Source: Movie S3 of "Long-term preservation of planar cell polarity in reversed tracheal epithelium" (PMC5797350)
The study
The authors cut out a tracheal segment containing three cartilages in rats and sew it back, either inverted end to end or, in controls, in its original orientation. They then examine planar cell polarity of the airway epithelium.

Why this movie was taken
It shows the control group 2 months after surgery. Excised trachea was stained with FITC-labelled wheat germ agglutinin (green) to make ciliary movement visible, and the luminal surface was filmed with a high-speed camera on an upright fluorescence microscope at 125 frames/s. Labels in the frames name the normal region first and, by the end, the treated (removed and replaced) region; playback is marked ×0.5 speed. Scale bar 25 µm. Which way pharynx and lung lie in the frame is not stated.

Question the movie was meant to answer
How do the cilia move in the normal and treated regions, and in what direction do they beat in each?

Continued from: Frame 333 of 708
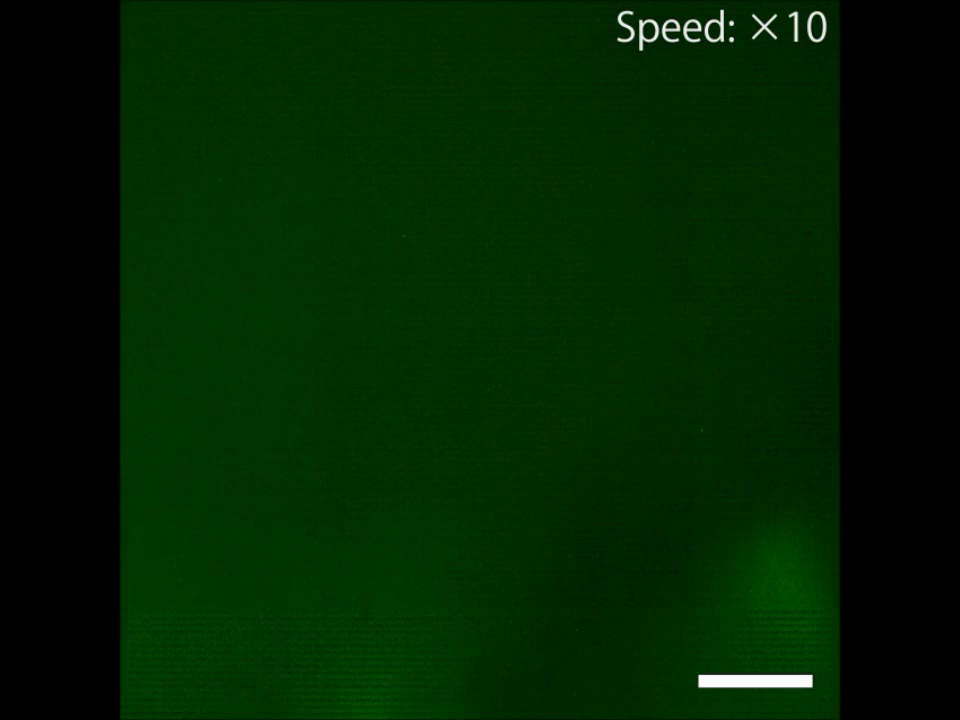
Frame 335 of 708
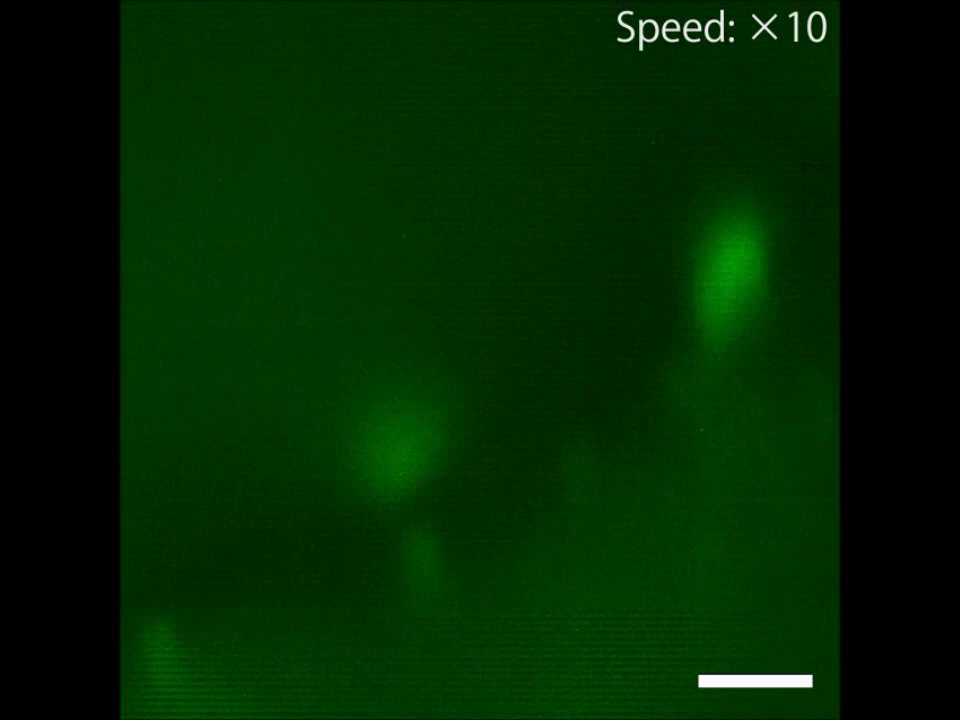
The epithelium entering view carries more lectin-binding patches than the last stretch: a bright oval one about 15 by 30 µm, a softer round one about 20 µm across, a small elongated one beside it, and part of another at the field edge. The oval and round patches are probably the two last seen near the margin, both carried roughly 55-65 µm in about the same direction. Their spacing is only roughly kept, so this match is uncertain, but such a shared jump fits continued travel rather than mucus transport.

The larger patches probably each span several neighbouring ciliated cells, although adherent mucus would also bind wheat germ agglutinin. The oval and small patches are stretched along the direction of travel, as motion blur would produce, so this is not evidence of planar polarity. The reappearance of patches suggests the sparse stretch was local or out of focus. Beating and stroke direction remain unreadable.

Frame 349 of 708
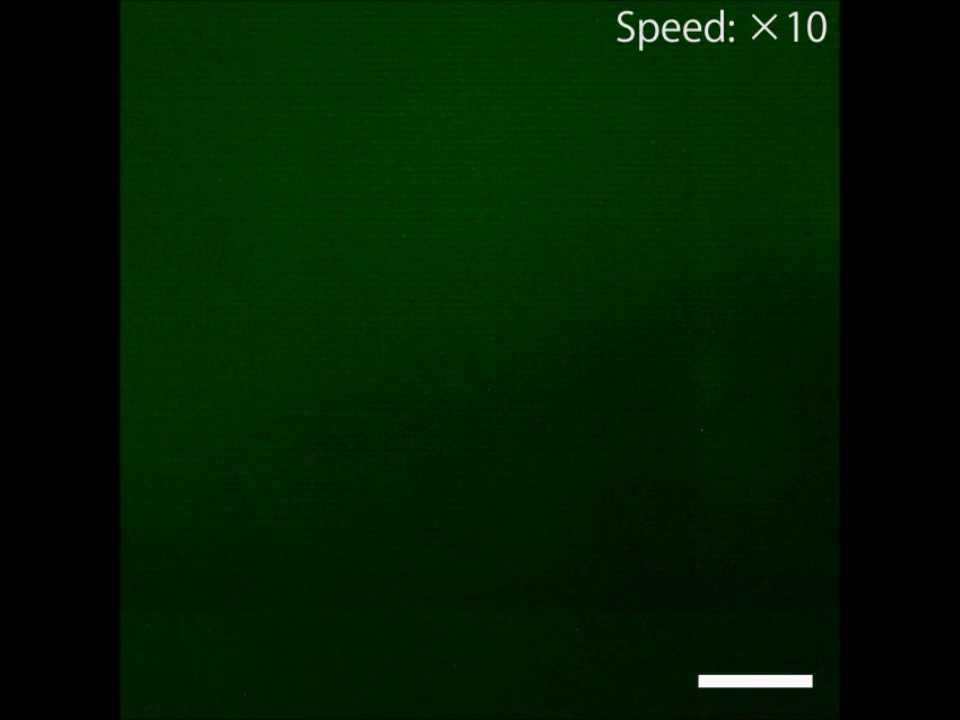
The epithelium along this stretch is uneven in lectin binding, passing from a richly labelled area to a nearly blank one. Several patches, from under 10 to nearly 30 µm long, came into view. They were followed by two bright patches about 20 µm wide, one continuing into a fainter curved band around a dark gap some 25-30 µm across. The larger patches could each be a few neighbouring ciliated cells, and the gap a group of non-ciliated cells. A pit, a fold or mucus draped around an opening would look similar, and nothing identifies a suture site.

Two compact patches beside a broad, blurred one came next. They gave way to haze with soft patches, then to a single sharper patch about 25 µm long, and now almost nothing. Whole groups were replaced too abruptly for cilia to be lost or regrown, so this is still travel across a surface of varying height. The return of well-labelled patches supports the view that the sparse stretches are local or out of focus, not a continuous failure of ciliary recovery. Beating and polarity remain unreadable.

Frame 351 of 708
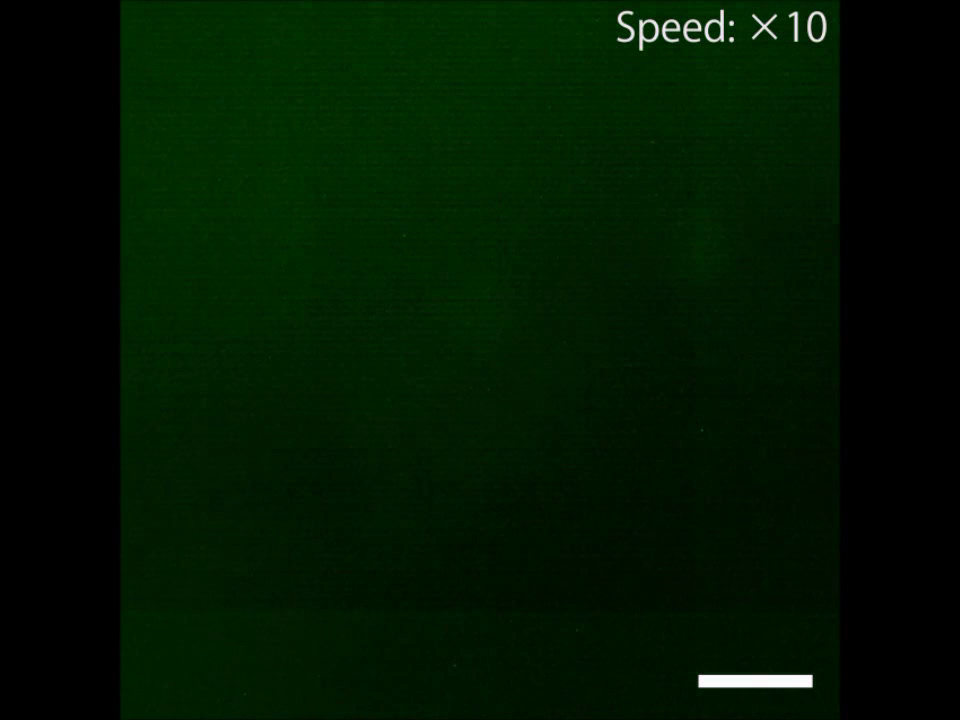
The epithelium here is still almost blank, but it is not bare: two very faint, soft lectin-binding patches, about 10-15 µm wide and roughly 50 µm apart, now lie within the haze. They match the size of tufts on one or a few ciliated cells, although mucus at secretory cell or gland openings would bind wheat germ agglutinin too. One was probably just discernible before and has moved about 30 µm, which suggests the field is still travelling rather than cilia newly appearing.

The broad haze has dimmed and retreated toward one side. A brightly labelled area, such as a fold, ciliated group or mucus sheet, is probably passing out of view or further out of focus; shedding of cilia or mucus clearance would not explain the patches emerging at the same time. This stretch therefore still gives no evidence of lost cilia or a suture line, and beating and polarity cannot be read.

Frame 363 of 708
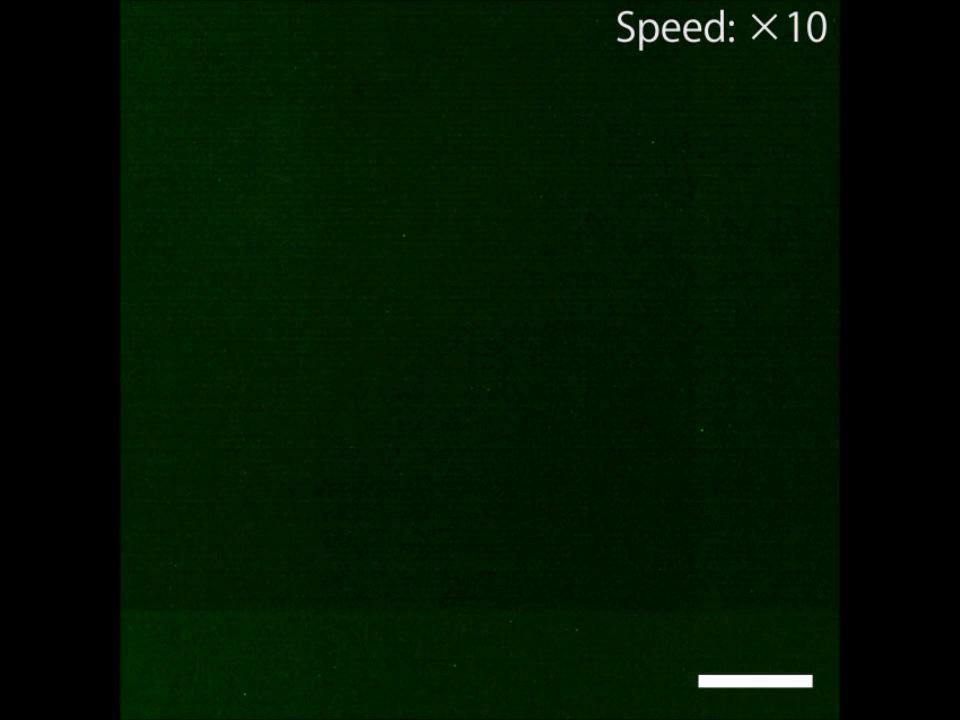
The epithelium passes through the least labelled stretch so far, then lectin-binding material begins to return. The two faint patches go within a frame or two, and the haze also sinks to a minimum before slowly recovering on the same side, where a very soft patch roughly 15 by 25 µm is now barely discernible. It could be the tufts of a few ciliated cells out of focus, or mucus.

Earlier blank stretches kept an obvious haze of out-of-focus label, whereas here even that nearly fades. A true local shortage of cilia and mucus is therefore somewhat more plausible than before, as might occur over a scar or near a healed join. A dip in the surface far below the focal plane would look much the same, and no suture is visible. The tiny specks stay fixed while the tissue pattern changes, so they are camera noise, not secretory granules. Beating and polarity remain unreadable.

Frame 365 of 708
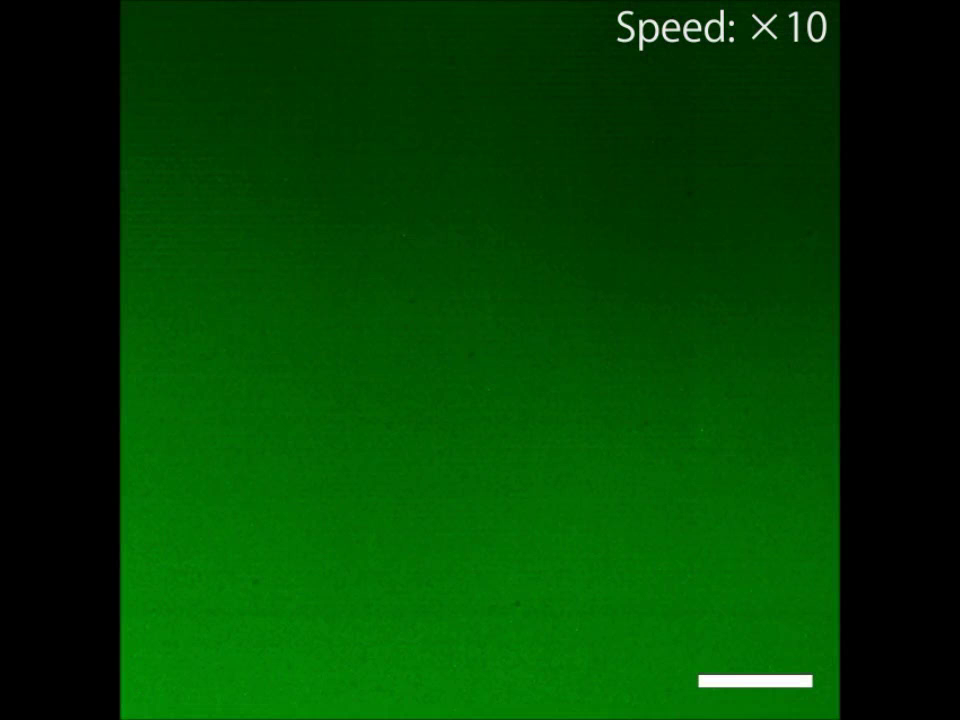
A strongly fluorescent source now lies in or near the field, far from focus: within a single frame the near-blank stretch gives way to a smooth glow. It is brightest along one edge, fades over more than 100 µm toward the opposite corner, and then holds steady. No tuft, cell border or gap can be made out within it. Cilia could not regrow, nor mucus be secreted, so abruptly; fast travel, a refocus or a cut in the recording is likelier.

The source could be a thick mucus mass, a raised fold or a densely ciliated area at another height, all rich in glycans that bind wheat germ agglutinin. Scar tissue or suture material at the join, trapping lectin or autofluorescing, is also possible, but nothing identifies it. The glow is brightest along a different edge from the earlier faint haze, so it may be a separate structure.

Strong label so close by makes the preceding dark stretch, at most, a local gap in cilia and mucus. Beating and polarity remain unreadable.

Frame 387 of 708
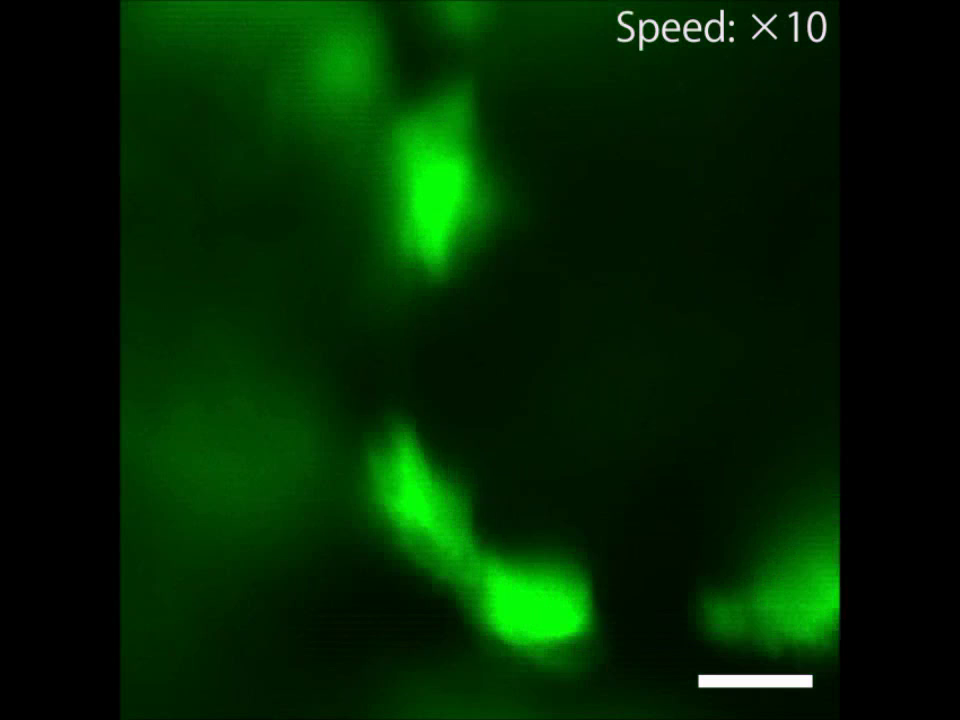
The tissue behind the glow now comes into focus as a broad, irregular lectin-binding area, the most disturbed stretch so far. First the glow fades to show a faint mesh of thin, wavy strands, with a small bright body about 9 µm long and then one about 30 µm across lying along it. The haze returns and resolves into a smooth mass beside a dark cleft. Then comes a finely textured sheet with a very bright mass and a ragged ring of fragments roughly 60 µm across. This supports the earlier reading of the glow as a labelled structure out of focus.

The mesh, ring and sheet are too large and uneven for single ciliary tufts. The strands and texture are what exposed matrix fibres could look like, since matrix glycoproteins can also bind wheat germ agglutinin. The view must cross one join between normal and replaced trachea, and this stretch is the best candidate for it. Mucus caught on a fold remains possible, because no suture is seen.

The bright patches now bordering a nearly unlabelled area, about 20-40 µm long, could be groups of ciliated cells beside non-ciliated ones, or mucus. The scene changes too fast for regrowth or secretion, so travel and refocusing continue, leaving beating and polarity unreadable.

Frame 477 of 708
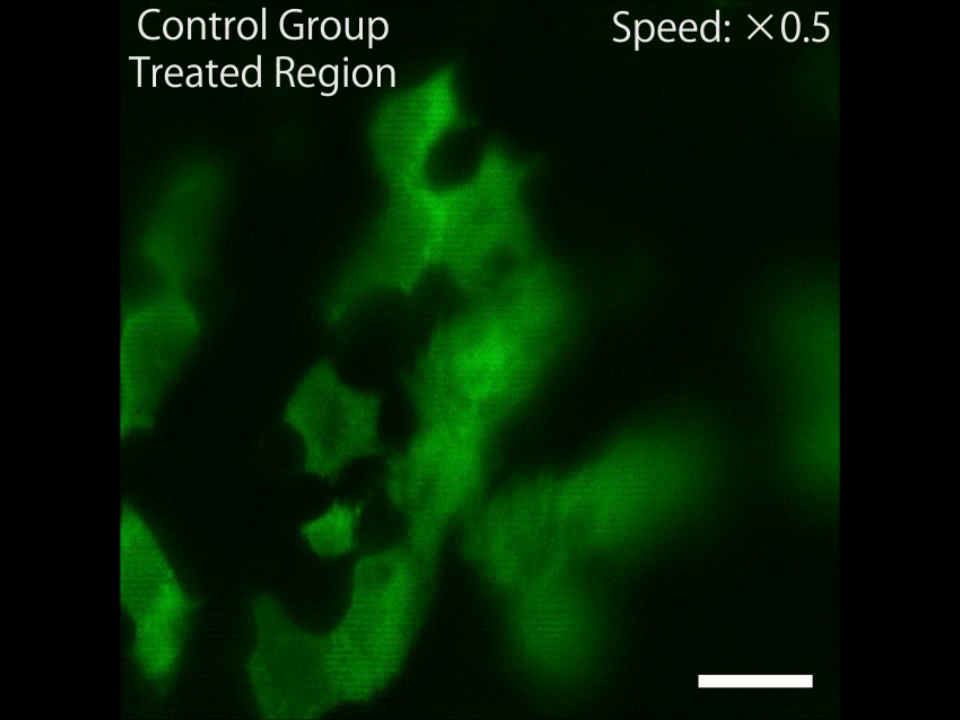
The replaced segment, now named by the label, carries a substantial lectin-labelled epithelium two months after surgery. The transit toward it is mostly blurred, but at two stops the epithelium is sharp: groups of labelled cells up to about 50 µm across, and separate polygonal or star-shaped patches about 15-25 µm wide, lie among unlabelled areas. The labelled field then slows, showing a nearly continuous band over 100 µm long with smaller patches beside it. Their concave, pointed borders fit around rounded unlabelled gaps, as if squeezed between bulging non-ciliated cells, probably secretory. This weighs against widespread loss of ciliated cells, though wheat germ agglutinin alone cannot prove that every patch is ciliated.

The tissue still creeps past by about 8 µm while patches on one side soften and the band and its branch sharpen, and a beaded line of puncta beside the band disappears. The focal plane is therefore moving through a sloping surface. The puncta could be ciliary tips, mucus or glycoprotein on a cell border.

Fine streaks now emerging in the branch may be cilia, and the labelled cells probably already flicker at about 12 times a second, a plausible ciliary beat. With drift and focus changing over so short a view, direction cannot yet be compared firmly with the normal region.

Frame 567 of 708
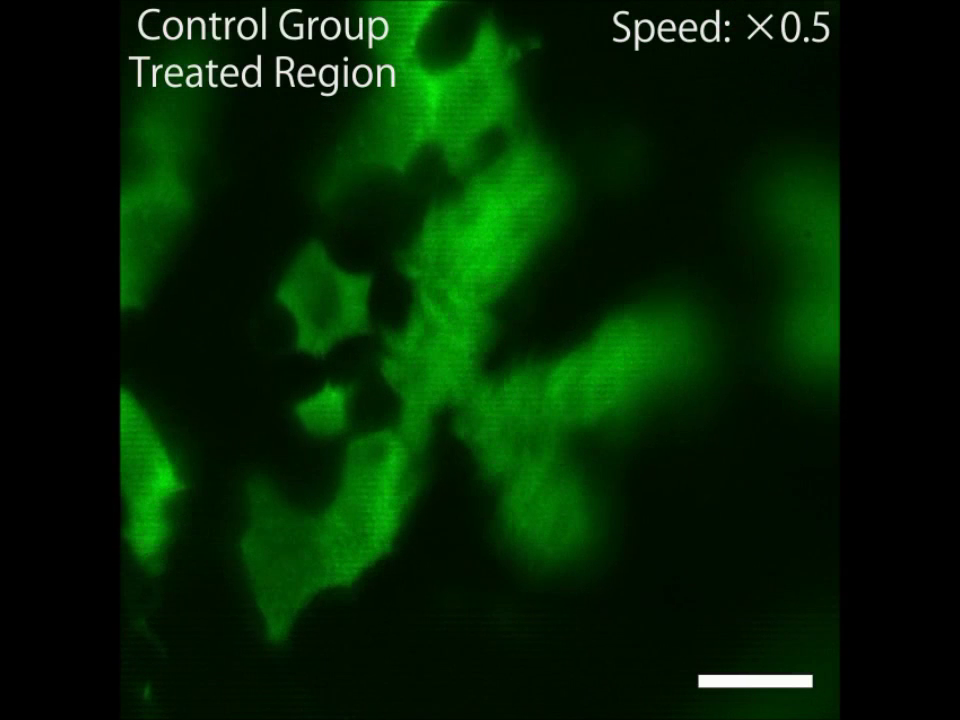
Cilia in the replaced segment are beating, at about 11-13 strokes a second: the long band and its branch flicker rhythmically at their margins and in internal texture, while the neighbouring cells and rounded gaps keep their shapes. The rate is close to that of the normal region, so the motor machinery works at ordinary speed two months after surgery. The band's edge goes from smooth to serrated and back, and fine, roughly parallel streaks sharpen in the branch, then soften, as expected if bundles of anchored cilia bend through the focal plane. The interiors of the smaller star-shaped and polygonal patches hardly flicker. They may therefore be non-ciliated cells with a lectin-binding coat, or cells focused below their cilia, rather than the beating single ciliated cells their label suggested.

All structures shift together by about 30 µm, then drift back about 4 µm, so this is field movement, not mucus transport.

Once the tissue settles, the brightening crosses the band and branch mostly toward the band's serrated side and the round patch, so neighbouring ciliated cells share a polarity. In the normal region the wave crossed the field in roughly the same direction, which fits preserved planar polarity if the view has not been rotated. Wave direction is not yet stroke direction.

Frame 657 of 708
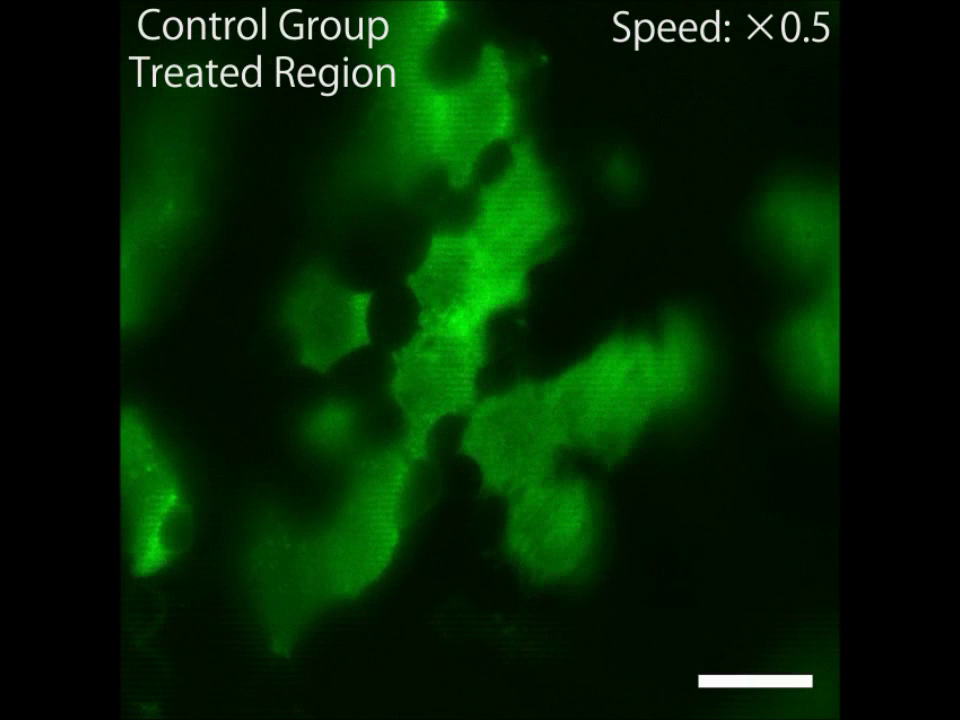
Cilia in the replaced segment beat steadily, at about 11-13 strokes a second, so each beat lasts about five frames. An early focus shift and a few micrometres of drift soften the star-shaped patches and sharpen the band's scalloped border. After that, this border and the rounded gaps hold still while the band's opposite margin frays, throws out thin strands and smooths again. Streaks in the branch come and go, and the bright zone in the band moves along it. Rhythmic motion confined to some margins and textures fits anchored, dynein-driven cilia rather than refocusing or drifting mucus.

Within the band, smooth areas with concave, pointed outlines now adjoin the changing, frayed zones. They flicker weakly at the beat rate, so they are probably ciliated cells seen near their apical surface, below the moving shafts. The similar star-shaped cell beside the band hardly flickers at all, so it may lack beating cilia, or its cilia may lie out of focus.

The changing fringe lies mainly on one side of the band, and the wave of brightening again runs toward that side and toward the round patch, as it did across the normal region. A sloping surface would expose shafts on one side too, but it would not make the wave travel one way. A shared beat polarity across these cells is therefore the better reading.

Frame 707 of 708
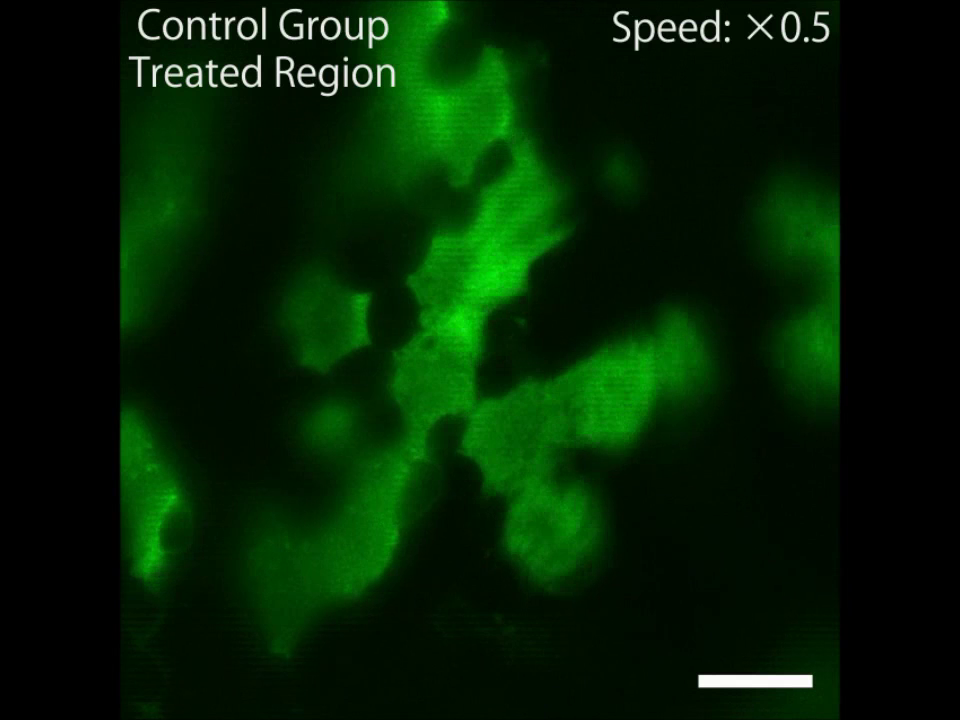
Cilia in the replaced segment beat to the end of the recording, in an epithelium that holds still. The band's scalloped border, the rounded gaps and the star-shaped cell keep their outlines. Meanwhile the band's opposite margin goes from smooth to serrated and draws out into a point several micrometres long, within reach of airway cilia, again and again every few frames. The round patch beside the branch, about 20 µm wide, alternates between filled, streaked and ring-like, so it is a beating ciliated group too. Such reversible, local changes fit anchored cilia bending through the focal plane, not drifting mucus.

The branch shows the beat most clearly. Averaged over many beats of this steady view, a bright bar forms on its far side and sweeps across to the margin nearest the round patch, which pushes out 4-5 µm over a little more than half of the cycle, then withdraws about one and a half to two and a half times faster. If the slow outward creep is the recovery stroke and the quick withdrawal the effective stroke, the effective stroke points away from the round patch, against the wave. Its optical edge is not a single traced cilium, so this is probable rather than seen.

The wave runs within about 50 degrees of the normal region's, and the weaker margin asymmetry there has the same sense. The replaced segment therefore probably beats in the same direction as its normal neighbour, as preserved planar polarity would give.

